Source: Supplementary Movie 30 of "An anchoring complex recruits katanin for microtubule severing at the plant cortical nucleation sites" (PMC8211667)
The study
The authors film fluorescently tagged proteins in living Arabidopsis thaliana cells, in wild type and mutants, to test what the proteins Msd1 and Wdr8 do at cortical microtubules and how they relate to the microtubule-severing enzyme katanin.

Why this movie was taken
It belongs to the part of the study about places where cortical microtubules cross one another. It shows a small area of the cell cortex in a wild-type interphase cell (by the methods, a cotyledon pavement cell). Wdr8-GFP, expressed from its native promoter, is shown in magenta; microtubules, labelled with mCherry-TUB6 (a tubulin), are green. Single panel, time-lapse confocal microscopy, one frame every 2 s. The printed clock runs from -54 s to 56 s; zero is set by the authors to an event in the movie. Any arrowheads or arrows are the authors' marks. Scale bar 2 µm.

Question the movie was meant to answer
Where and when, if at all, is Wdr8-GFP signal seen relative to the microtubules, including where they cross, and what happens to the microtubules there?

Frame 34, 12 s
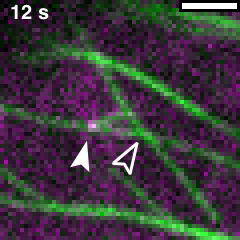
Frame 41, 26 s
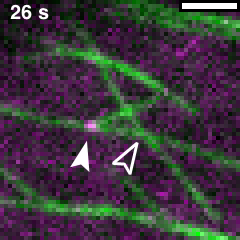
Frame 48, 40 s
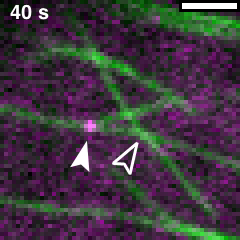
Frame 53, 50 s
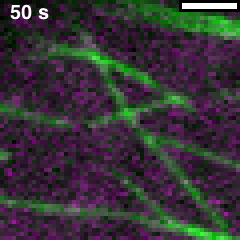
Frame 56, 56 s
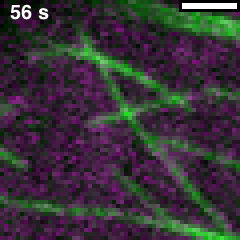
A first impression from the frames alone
Wdr8 leaves the branch base as the host is cut at a different site. Seen: the Wdr8 focus is strong at 36-40 s, weaker at 42 s and gone by 46 s. The host opens a gap beside the crossover by 46 s, and its shrinking end reaches the branch base only around 48-50 s. Loss of host lattice under the focus therefore cannot explain the departure. Known: katanin acts both at nucleation sites, with Msd1-Wdr8, and at crossovers. Inference: this may be two independent cuts close in time, a local wave of katanin activity, or a mechanical or lattice signal from the cut that releases the complex. The daughter's own release cut is hidden because the host vanishes. One coincidence cannot exclude chance.

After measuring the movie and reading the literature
Anchor spot vanishes as its microtubule is cut
In one filmed event, a protein spot at the base of a new microtubule disappeared in the same two-second step in which the parent microtubule was cut almost 2 µm away, before the parent's shrinking end could reach it; whether the cut caused the loss is untested and coincidence is the likelier reading.

What is untested comes first: this is one event, no other opened movie shows a marked host being cut (0 of 5), katanin is not labelled, and two-second frames cannot order the loss and the cut. No cause can be claimed.

A daughter microtubule grows from a Wdr8-marked spot on a host that an older diagonal crosses about 1.7 µm away. The spot stands far above background up to 44 s (z 6.9) and is at its pre-nucleation level at 46 s (z 2.1, within controls). Dimming at 42-44 s is no deeper than earlier dips. The host is whole at 44 s and almost gone just left of the crossover at 46 s. Its new end retreats at 0.41 µm/s, is still 0.91 µm from the base at 46 s, and reaches it near 48.3 s; the fitted cut is at 44.2 s. So the first reader's key point stands: the lattice under the spot was present when Wdr8 left. "Before the cut" does not stand; they share a frame interval.

Coincidence remains the likelier reading. The spot left 44-46 s after nucleation, and wild-type daughters release at 63.8 ± 32.3 s. In three of three arrowed foci followed to loss in other movies (one Wdr8, one Msd1a, one MZT1), signal fell within one to three frames with no visible cut of the host. In one movie an Msd1a spot survived the cutting of another microtubule nearby. Against this, the match to a single frame has roughly a 3% chance, or 8% within one frame either way, uncorrected for choosing it afterwards.

A second measurement also went partly against ordinary release. After the loss the daughter's minus end did not recede in 11 s, whereas it receded 1.24 µm by 9 s in Movie 1 and 1.82 µm by 11 s in Movie 3. Yet in Movie 11, which the authors present as ordinary release, the end also stayed put for 25 s after MZT1 loss (Fig. 2d). A stationary end therefore does not settle the matter. Recoil of the microtubules could not be measured cleanly, so a tension signal is neither seen nor excluded.

The source prints this event in Fig. 6f: the spot is present at 44 s and absent at 46 s, unremarked, because the panel is there to show that crossover severing lacks Wdr8. Its Fig. 2 classes of loss do not include a host cut. The nearest other paper opened, a katanin review, treats the two severing sites as separate pathways. What is left as new is the measured timing in one event.

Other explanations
1. The cut releases the complex by a mechanical or lattice signal that outruns the shrinking end: ~17%. For: same-frame timing; stationary minus end. Against: 3 of 3 control losses needed no host cut; the stationary end also occurs in Movie 11; recoil could not be measured because host overlap disappears; n = 1. Needed tests, not possible here: more marked hosts cut, laser cuts, faster frames.
2. Local rise in katanin activity at both sites: ~12%. For: katanin acts at both kinds of site (Figs 3, 6). Against: Movie 29, 1 of 1, though only one field. Untested: no katanin label; the Movie 27 focus count was swamped by bleaching and background.
3. Host lattice lost from under the focus: <3%; the tip was 0.91 µm away at 46 s.
4. Focus drift, bleaching or display artefact: ~2%; steady background, same loss in the grey panels of Fig. 6f.
5. Host end catastrophe rather than a cut: <3%; host persists right of the crossover (x 170-190).

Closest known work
PMC8211667 (opened, source; nearest): same event in Fig. 6f, complex lost at daughter release, katanin at both sites. Left as new: only the measured timing of focus loss against a cut of its own host elsewhere, in one event.
PMC10095862 (passages opened; katanin review): crossover and nucleation-site severing as separate pathways, Msd1-Wdr8 only in the second; crossing microtubule usually cut, new plus ends depolymerise. Differs: no timing between the sites; here the older, crossed host is the one cut.
PMC10095967, PMC5443160, PMC4203123, PMC13550708: search listings only, not opened. Six searches listed no report of a nucleation complex lost on a remote cut of its mother; the older papers the source cites were not read, so absence is not established.

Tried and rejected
Gradual fading from 40 s: within earlier dips. Loss clearly before the cut: rejected, same interval. Automatic magenta maximum caught the arrowheads, replaced by a fixed ROI. Recoil at the cut: diagonal centroid 137 to 143 px at one height, confounded by loss of host overlap. Stationary minus end as proof of abnormal release: weakened by Movie 11. Katanin wave from Movie 27: focus count falls from 16 to 2 with bleaching, uninformative. Movies 5-8 lack a microtubule channel by description and were not opened.

